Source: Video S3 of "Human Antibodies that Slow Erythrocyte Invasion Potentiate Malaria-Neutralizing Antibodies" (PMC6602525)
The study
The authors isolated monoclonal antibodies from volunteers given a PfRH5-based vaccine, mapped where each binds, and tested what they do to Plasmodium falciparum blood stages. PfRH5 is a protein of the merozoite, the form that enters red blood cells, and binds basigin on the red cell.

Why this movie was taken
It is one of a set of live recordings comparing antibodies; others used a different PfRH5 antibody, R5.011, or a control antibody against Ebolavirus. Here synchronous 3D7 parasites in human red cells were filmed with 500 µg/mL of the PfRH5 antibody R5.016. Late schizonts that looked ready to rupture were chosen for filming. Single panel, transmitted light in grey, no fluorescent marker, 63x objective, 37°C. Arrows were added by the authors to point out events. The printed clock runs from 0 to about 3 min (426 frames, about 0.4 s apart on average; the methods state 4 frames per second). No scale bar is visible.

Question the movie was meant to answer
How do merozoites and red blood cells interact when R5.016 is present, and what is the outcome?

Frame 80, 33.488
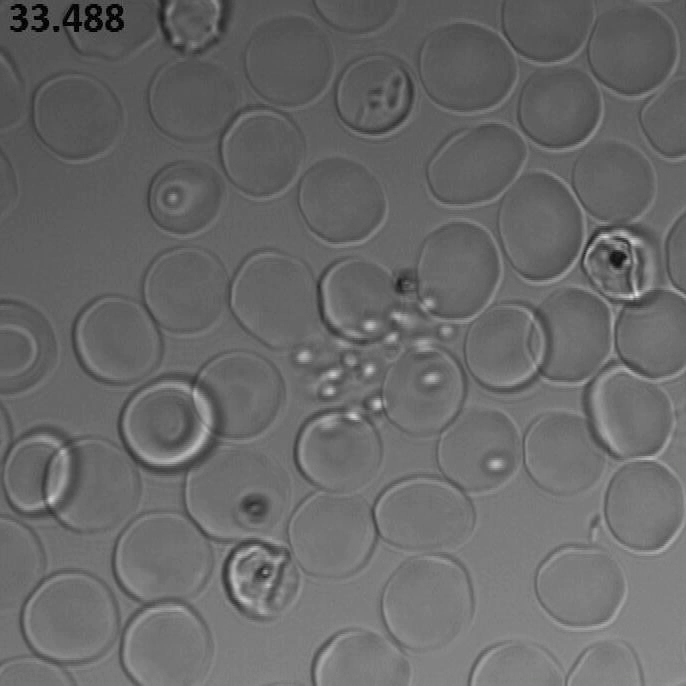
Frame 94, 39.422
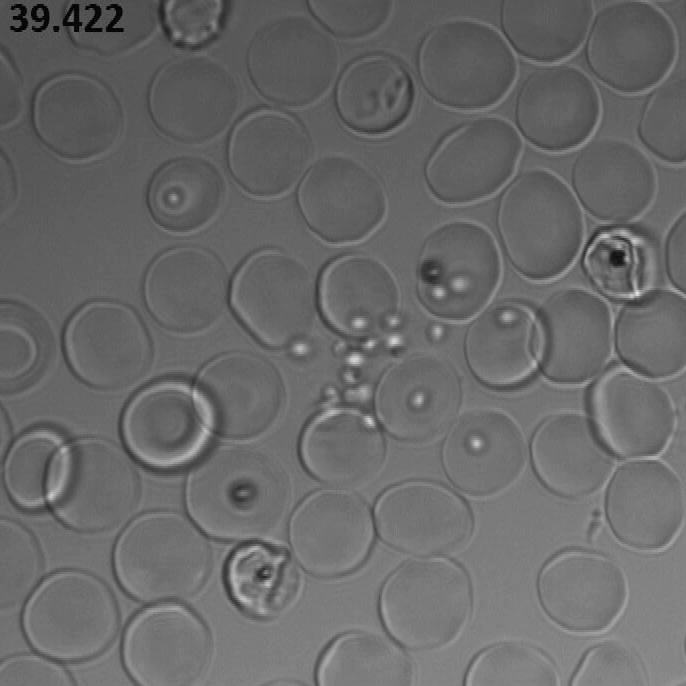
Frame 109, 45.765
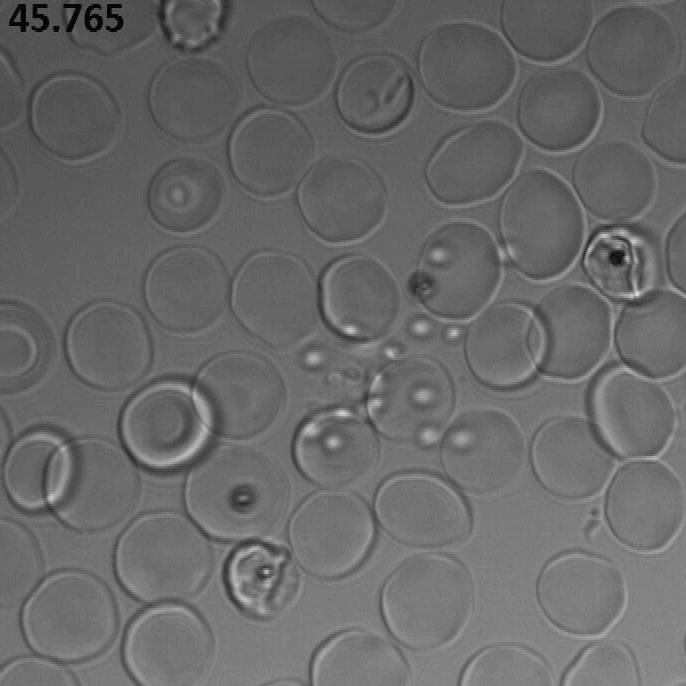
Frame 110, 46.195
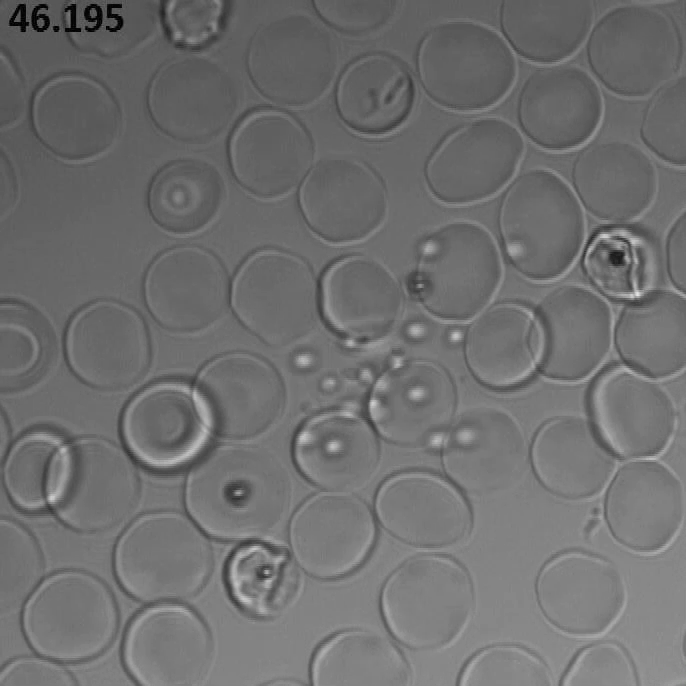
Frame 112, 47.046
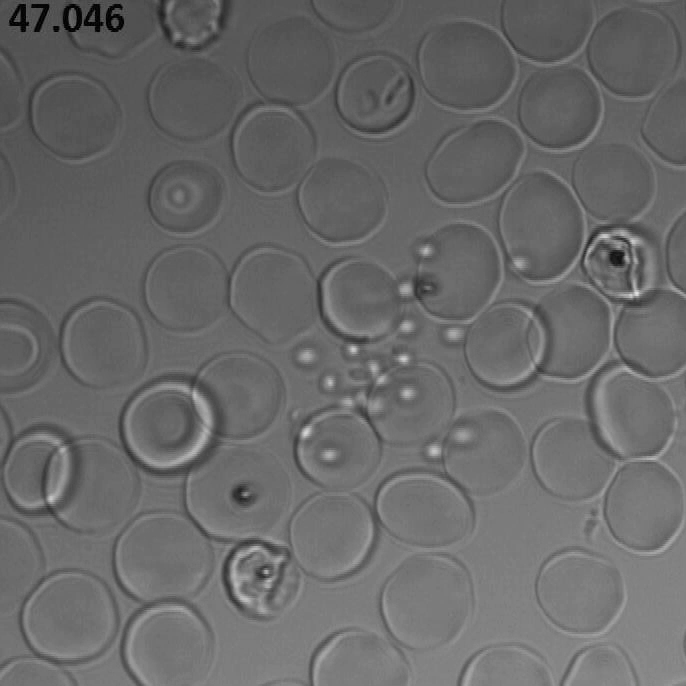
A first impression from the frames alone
The residual haemozoin wanders around one red cell for more than two minutes without leaving it. Frames: from about 33-39 s the pigment visits the centre, the swarm-side rim, the opposite rim, the top and the lower rim of the same cell, and is still at its edge at 3:00. It crosses the face in seconds yet does not escape into the gaps. Inference: it behaves like a particle held near a surface by a loose, mobile tether, or caged above or beneath the cell. The residual body may carry parasite membrane or shed adhesins. The notes use pigment as a purely passive drift control, and weak adhesion would weaken that comparison with merozoites.

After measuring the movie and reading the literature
Freed malaria pigment lingers over one red cell
In one movie, the dark waste body left by a burst malaria parasite spent over two minutes over or at the rim of one red blood cell while moving as fast as it did before reaching it, so it looks loosely confined rather than glued; what confines it was not tested.

When a schizont bursts it leaves a dark clump of haemozoin. Here one clump drifts from the swarm, touches a neighbouring red cell, slips back into the gap at frames 80-86, and from frame 90 stays over or at the rim of that cell to the end, 142 s. Ninety percent of those frames lie inside the outline and 98% within 1.15 radii. It steps outside several times, up to 1.48 radii, so 'without leaving' overstates it. Cell and stage are still. This is one clump, one cell, one movie.

Is it held? The tests that would say, depth, inert beads and stripped cells, cannot be run on this footage. What can be measured is mobility. The diffusion coefficient is 0.28 µm2/s before the clump meets the cell, 0.30 over it and 0.28 at its rim, with overlapping intervals; longer lags agree. It visits most of the face fairly evenly. The same method does detect capture: a second clump in the field slows to 0.13 with a flattening MSD after frame 365. So strong or dragging adhesion is not seen; a slippery, weak attraction is not excluded.

The second clump, already free at frame 1, is a natural comparison. It stays over another cell for frames 66-162 (41 s), within 1.3 radii for about 88 s, and then leaves. In Video S2 the clump crosses a cell in about 9 s and drifts off; in S1 it stops on the glass. Two of four free clumps lingered, both in this crowded field.

Against a purely accidental stay: in an open field a particle this mobile would keep so close in 0.2-0.8% of runs. Treating the eight neighbouring cells as walls raises this to 0.3-8%, depending on the criterion and mobility. Crowding therefore explains part of it, and a shallow trap of 2-3 kT would make it unremarkable. Weight, the cell's dimple, a crevice beneath it or weak attraction could each supply that, and focus profiles do not separate above from below.

The paper plots invasion times and does not discuss the pigment. The nearest opened paper already shows the digestive vacuole remaining with debris near the rupture site for hours. What is new is only a track of one such body over an uninfected cell. I judge it loosely confined Brownian motion: real, minor, and not evidence of adhesion.

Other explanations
1. Loose, mobile tether or weak adhesion by residual-body membrane or shed ligand: about 13%. For: a 2-3 kT attraction would give this dwell; pure free diffusion rarely does. Against: no slowing over A or at the rim, easy exit and re-entry at f75-89, P2 leaves its cell. A tether adding no drag is not excluded.
2. Chance, with crowding by neighbours and selection of one cell after the fact: about 14%. For: P rises to 0.014-0.082 once neighbours are walls, and P2's 37 s stay (f75-162) has P 0.08 in an open field. Against: the stricter occupancy test stays at 0.003-0.021.
3. Tracking error, stage or cell drift: about 3%. Against: overlays, fixed pigment, cell registration.
4. R5.016 effect: not testable, one movie per antibody.

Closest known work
PMC1885441 (opened by keyword), nearest: sealed-chamber DIC; each rupture leaves a haemozoin-containing digestive vacuole, parasites and membrane fragments within about 663 µm2, stable for hours. Same: the pigment body stays near the rupture site. Differs: end-state footprint on the chamber wall. Left as new: only a track and mobility of one pigment body over an uninfected red cell.
PMC11449297 (opened by keyword): optical-tweezer attachment of merozoites to red cells. Same: what sticks to red cells. Differs: merozoites and forces; no pigment result in the passages read.
PMC3913902 (listing only): haemozoin released at lysis and taken up by phagocytes; no red-cell dwell in the listing.
Ten searches (26-30 are the eight run) listed no paper on pigment dwelling on red cells; absence from open-access titles and abstracts is weak evidence.

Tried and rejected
First tracker sat up to about 8 px off the ring-shaped pigment image; replaced. Radial edge fits were contaminated by neighbours; fixed ellipses checked by registration and overlay. First S2 track jumped to a stationary dark body near f100; a reseeded one follows the pigment to about f175 and then is lost, so S2 dwell is read from frames. Focus profile as a height gauge: inconclusive. Merozoite mobility over A: 15 links (D 0.53), linking-biased, not used. Bright-spot counts over A may include the pigment's bright core and rim. The open-field null was too harsh; rerun with neighbours as walls it weakened.

